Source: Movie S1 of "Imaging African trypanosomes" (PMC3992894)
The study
A review of how imaging methods, from light and electron microscopy of cultured cells to whole-animal imaging, are used to study Trypanosoma brucei, the extracellular single-celled parasite that causes human African trypanosomiasis (sleeping sickness) and is transmitted by tsetse flies. The review describes the parasite as a curved, elongated cell, about 12-35 µm long and 1.5-3.5 µm wide depending on life cycle stage, with a single flagellum that emerges from the flagellar pocket and extends anteriorly along the cell.

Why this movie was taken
It accompanies the basic description of the parasite's form. Bloodstream form T. b. brucei (the mammalian stage) were incubated with human blood and filmed by microscopy. It is a single panel, 512 by 512 pixels, 200 frames, shown in red and green. The paper does not say what the red and green channels report, which strain, label or microscope was used, or the frame interval; no clock or scale bar is visible in the first and last frames.

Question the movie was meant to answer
How does a bloodstream form trypanosome behave over time among human blood cells, in shape, position and contact with its surroundings?

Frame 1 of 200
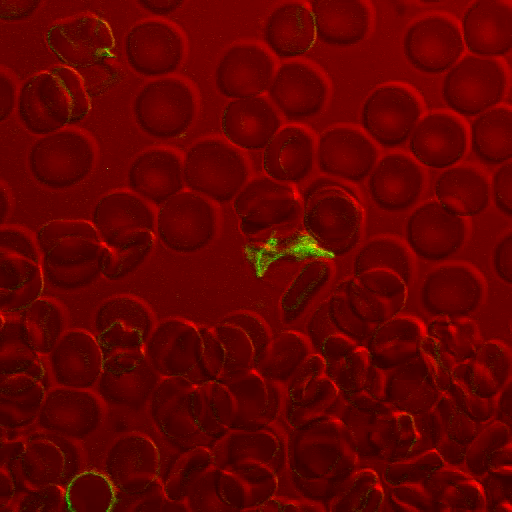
At least one extracellular trypanosome appears to lie among human red blood cells, which serve as its surroundings rather than its host cells, because T. brucei lives free in plasma and tissue fluid. From other work, its one flagellum leaves the pocket near the posterior end and runs forward attached along the body. Flagellar beating bends the flexible, microtubule-supported cell and usually pulls it flagellar tip first, while a dense coat of variant surface glycoprotein covers its surface. The movie can test how that beating changes the parasite's shape and position, and whether neighbouring cells obstruct it or give it something to push against.

At this moment the strongly labelled cell, probably the parasite, is wedged beside several red cells in a gap at the edge of the crowded region. If red cells are about 7–8 µm across, it spans only some 12 µm, with pointed projections instead of a smooth, elongated outline. It is probably folded or twisting, although movement during a slow scan could also break up its shape. A smaller bright patch at the rim of a red cell in the sparse region could be part of a second parasite. The signal's source is unknown and could include scattered light: it also faintly rims some red cells and strongly rims one, so it is not parasite-specific. Most red cells remain discs, some seen edge-on or overlapping. One frame cannot show swimming or attachment.

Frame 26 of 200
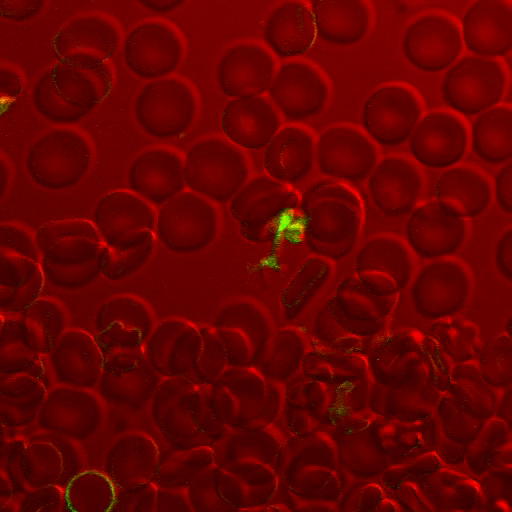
The central parasite keeps writhing without getting anywhere. Its outline changes almost completely from one frame to the next, so single beats are not resolved, yet the middle of the cell never strays as far as one red-cell width from its starting place. Most red cells hold their places, so drift cannot explain this. Bloodstream trypanosomes are known to tumble when frequent reversals of the flagellar beat keep redirecting the cell (PMC3499580). A loose snag could also hold it, but no fixed contact point is visible. A thin strand sometimes trails from the end lying in the gap and may be the free flagellar tip, which would make that end anterior.

Other probable trypanosomes do travel. One in the sparse region slips between overlapping red cells, tipping one on edge, and reaches the field's edge about halfway through; a labelled cell, perhaps the same one, reappears there and stays near the edge. Another enters from the opposite side and threads into the crowd, where at least one more is already moving. Red cells near all of them shift, and those in the crowd change outline, which fits parasites pushing cells aside, by tilting them, bending them or both. Nothing shows parasites entering them.

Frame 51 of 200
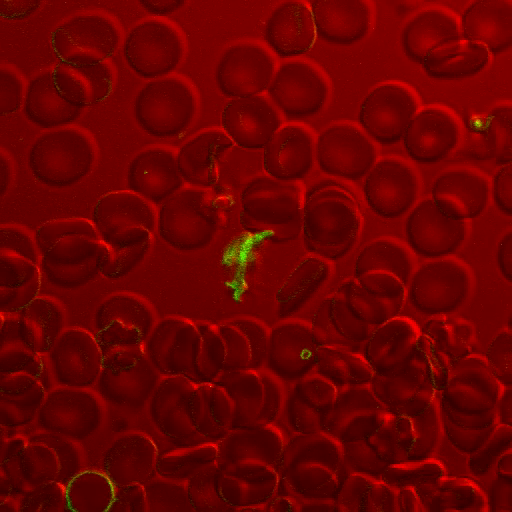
A second probable trypanosome crosses the gap and runs into the central parasite. It works out between red cells at the crowd's edge, trails thin strands as it enters the gap, overlaps the central parasite for several frames, and then appears among the red cells on the other side, next to the gap. While the two overlap, the central outline looks broad and branched, so a side branch here need not be a fold or a dividing cell. The central parasite is not carried along: it goes on turning, alternately lying along the neighbouring red cells and pointing into the gap. Neither end stays put, which weakens the idea of a firm anchor.

The traveller then stays with one red cell beside the gap, which looks dented where the labelled profile lies against it. Tilting could add to this, since earlier work found that trypanosomes readily displace red cells but do not deform them (PMC3499580). Elsewhere, the parasite at the far edge leaves early, another leaves through the outer side of the crowd, and one among the sparse red cells on the opposite side tips a disc on edge. Once the crowd is free of labelled cells, most of its distorted red cells look like smooth discs again, which supports temporary pushing rather than invasion or lasting damage.

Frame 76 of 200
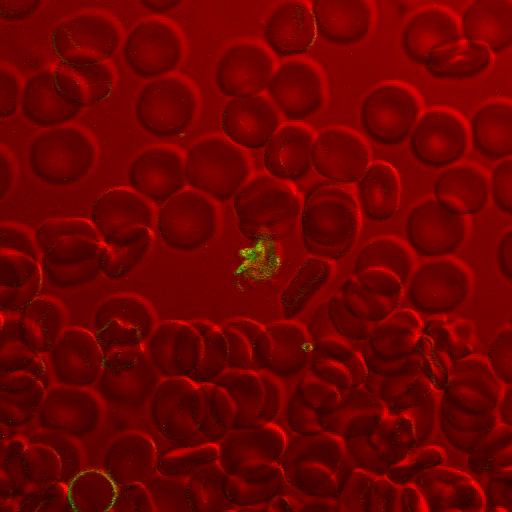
The central parasite keeps beating against its neighbours. Its brighter end swings back to the junction between the overlapping red cells many times and reaches the rim of the neighbouring pair for a sustained stretch late in the interval, before the cell pulls back and bunches up. The red cells wobble but do not let it through, so beating alone did not force a passage here. Its forked outline comes and goes from one frame to the next, which fits folding or movement during scanning but cannot exclude a dividing cell.

The traveller just beyond these neighbours does not pass quickly. It curls around two red cells in turn, which look bent while it is against them, then returns toward the gap, briefly overlaps the central parasite and disappears. The first red cell it had dented is a smooth disc once it has gone. A second traveller crosses sparse cells farther off, and a disc beside its route stays turned partly on edge. For the rest of the interval no other parasite is seen near the central one, which still gains no ground, so collisions alone do not keep it there. A crumpled cell at the crowd's edge stays unchanged with no parasite visibly beside it, so not every misshapen red cell reflects pushing.

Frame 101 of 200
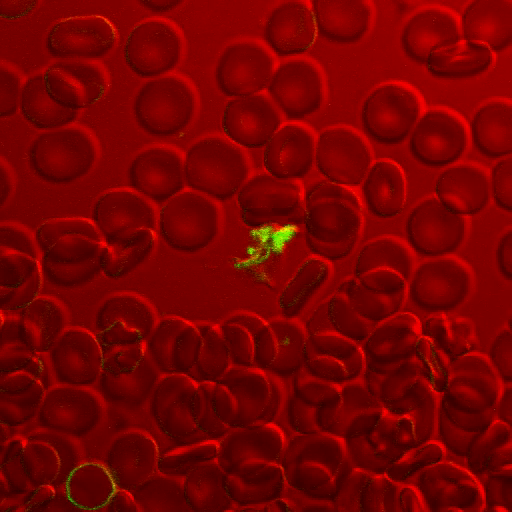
A probable trypanosome in the sparse region forces its way between two overlapping red cells and stays with them for much of the interval. Its compact end and long thin strands curl over and between the cells, which tip, fold and move apart; after it disappears one is left oblong, probably turned partly on edge. Parasites therefore can pass between loosely packed red cells. Meanwhile another labelled profile slides past the strongly rimmed cell at the field's border, shifting it slightly and briefly breaking its smooth rim before it looks round again, so that cell is movable and yields a little.

The central parasite gains no ground. One end repeatedly reaches the junction while the other sweeps through the open gap, and its middle moves least. The junction end alternates between bright and compact and faint and smeared, probably because the beating cell rolls through the focal plane or moves during a scan. Since both ends wander, an anchor at either tip is unlikely, though the mid-body could be loosely caught. Thin strands and specks beyond the gap end again look like a free flagellar tip.

A tiny ring that fades and reappears near the crowd's edge is probably a platelet or debris drifting through focus, so brief small signals alone are weak evidence of parasites.

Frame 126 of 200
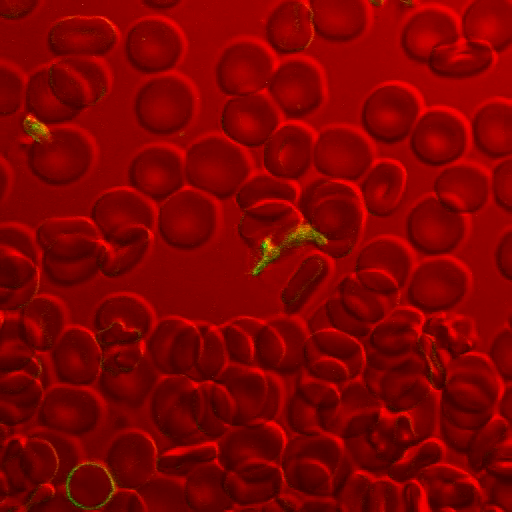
The central parasite goes on swinging in place between two kinds of posture. In about half of the frames it arches so that one narrow end reaches the rim of the neighbouring red cell pair, near the opening beside the edge-on cell; in the others that end points at the junction, blurs out of view or folds back. No contact lasts more than about three frames, so that end is neither anchored nor making steady progress through the opening. The other end keeps swinging through the gap and often carries a thin trailing strand or specks, probably the free flagellum. If so, the anterior end faces the open gap and the end at the red cells is the posterior one, so the cell is not simply swimming head-on into a blocked path.

For most of this interval no other parasite is visible near it, and still it does not leave. The flattened red cell beside the junction tips repeatedly and late on becomes clearly separable from a second cell behind it. The nearby edge-on cell hardly moves, so local pushing by the parasite is more likely than flow.

A compact labelled profile, probably another trypanosome, newly enters among the sparse red cells just before the last frame, with fainter signals at the field's edge. Their paths cannot be judged yet.

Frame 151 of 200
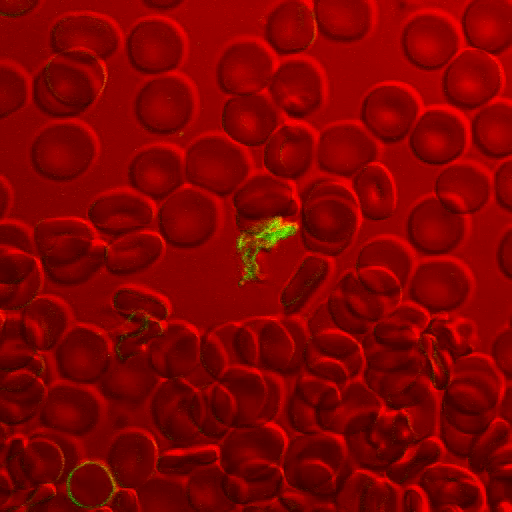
The central parasite now moves a red cell. The flattened cell beside it is swung sideways from its stack, cups around the parasite's bright end, stands upright against the neighbouring pair for several frames and then settles back. Earlier work found that trypanosomes displace red cells without deforming them (PMC3499580), and turning explains much of this, but the cell also looks curled, so some bending is probable. The parasite still ends almost where it began, alternating between straight, bunched and forked, and arched postures.

The compact profile among the sparse cells behaves like a swimming trypanosome: it circles over a disc, wedges among overlapping red cells, one of which folds sharply and soon reopens, then returns past the disc and leaves at the field's edge. At the same time another emerges from the crowd's edge and writhes in the open gap, and a third disturbs cells in the far sparse region.

The parasite in the gap probably moves on to the crumpled cell at the crowd's edge. That long-unchanged cell keeps its outline until a labelled profile newly appears beside it; it is then distorted between one frame and the next, and the disc beside it tips on edge. Contact with a moving parasite therefore probably did this.

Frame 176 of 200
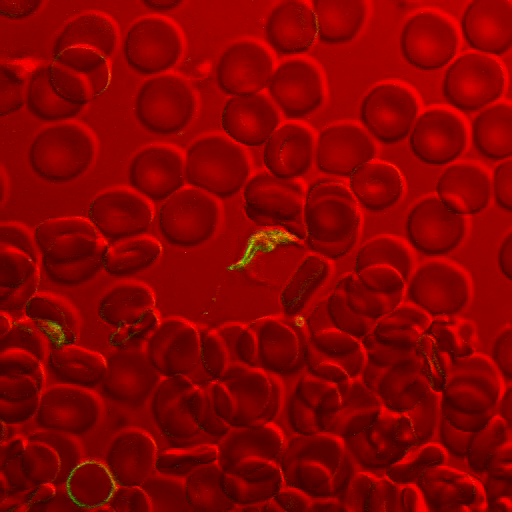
The central parasite keeps bending without advancing. It repeatedly straightens, bunches and arches so that a narrow end touches the red cell pair's rim near the opening beside the edge-on cell, then leaves again. Its other end still swings freely, with thin strands or specks beyond it. These brief contacts again argue against a firm anchor there; beating that keeps turning the cell in place, or a loose hold at mid-body, would both fit. Its outline is forked in some frames and a single curved, tapered body in others, so folding and division are still not separated.

Other probable trypanosomes are active at once. A compact body emerges beside the crumpled cell and moves off along the crowd's edge; the crumpled cell settles into a new, narrower shape rather than recovering its old one, while its neighbour turns back toward face-on. Among the sparse red cells one parasite folds and turns a red cell for many frames, and that cell is smooth again soon after the label leaves. Another stretches out and curls up near the field's edge, then drifts out of focus. Late on, a compact labelled profile nestles against a cupped red cell at the crowd's edge. The red cell appears to curve around it, but overlap does not show entry.

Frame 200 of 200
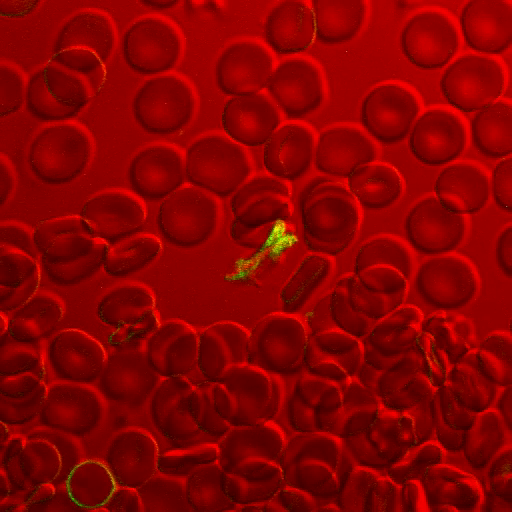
The central parasite ends the movie still beating in the same corner, and one neighbour again gives way a little. It alternates between lying along the junction, pointing into it and touching the pair's rim, without net travel. The flattened red cell folds and shifts away from the pair, leaving the parasite's bright end in a wider space. Since the pair barely moves, local pushing is more likely than flow. The fork keeps returning at that same end, so a fold, a dividing cell or two overlapping parasites remain possible. A loose snag also remains possible.

The compact profile against the cupped red cell at the crowd's edge disappears at once. That red cell is still crumpled in the next frame, then opens into a smooth, tilted outline, and a neighbour becomes more face-on, which fits a parasite passing over, under or alongside rather than entering. Few other parasites are visible for most of the interval, and the central one stays put all the same.

Near the end a labelled profile with a thin extension appears over cells at the opposite edge of the crowd, and those cells tip and overlap differently during and after its passage, so a moving parasite probably shifted them.

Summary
Bloodstream trypanosomes live outside host cells. From other work, a beating attached flagellum bends the flexible body and can pull it forward. Here the central parasite, identified by its strong label and constant writhing, keeps changing shape but its centre stays within about one red-cell width of its starting place from frame 1 to 200. Its posture differs almost completely between consecutive frames, so it is not going through a slow series of steps. Throughout, it swings between the gap, the red cell junction and the neighbouring pair's rim. It also moves neighbours: a flattened red cell is turned aside and back between about 135 and 144 and is folded and shifted again at 200.

Other probable trypanosomes travel. One slips between overlapping red cells from frame 1 and leaves by about 13. One crosses the gap, overlaps the central parasite (37–43) and works among the cells beyond until about 61. Others force cells apart (81–96), wedge among them (126–147) or shift them (153–176, 197–198). A crumpled cell at the crowd's edge, unchanged until 149, is distorted at 150 as a labelled profile appears beside it, and does not regain its old outline. Flagellar force therefore appears as turning, local pushing or travel, depending on the parasite. The frame interval is unknown, so no speeds can be given.

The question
The movie answers the question partly. Shape is clearest: the central parasite stretches, bunches, arches and forks, with beats too fast for the frames to resolve. It turns without net travel, while others pass among red cells. Contact is local and mostly temporary: the central parasite's touches on the pair's rim usually last one to three frames, and a red cell dented at about 50 is smooth by 62. Red cells are clearly displaced and tilted, and several look bent. Earlier work disagrees here: one study found that trypanosomes displace but do not deform red cells (PMC3499580), while another discusses force estimates made from red cell deformation (PMC4180810). No frame shows entry into a red cell. The movie cannot establish what holds the central parasite, firmly show which end leads, or say what the label reports. Slow scanning may distort the outline of a fast-beating cell, and parasites passing out of focus leave their number uncertain, although at least three besides the central one are visible together around 141.

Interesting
1. One parasite stays put while others travel, although obstacles spaced like blood cells speed forward swimming in other work (PMC3499580). It stays even when no other parasite is near, and both ends wander while its middle moves least, so an anchor at either tip is unlikely. It could be tumbling in place, loosely held at mid-body or from below, damaged or dividing. I am confident of the difference but not its cause. Faster three-dimensional imaging with a flagellar marker, plus optical tweezers to move the neighbouring red cells, could separate these.

2. A thin strand recurs beyond the end in the gap (for example 8–9, 16, 124, 179), and the fork recurs at the opposite end. If the strand is the free flagellar tip, the anterior end faces the gap. Division in T. brucei cuts from anterior to posterior (PMC10863849), so a fork at the other end would then be more easily a fold, a scanning artefact or a second parasite. My confidence is low. DNA staining to count nuclei and kinetoplasts, with flagellar labelling, would test it.

3. One red cell keeps a strongly labelled rim, unlike most neighbours, and stays round except when a passing labelled profile disturbs and shifts it (88–91). It could be a ghost or spherical cell binding more label, or simply reflecting light. The persistence is certain; the cause is a guess. Parasite-free and unlabelled blood controls, spectral imaging and a hemoglobin absorption measurement would help distinguish these.

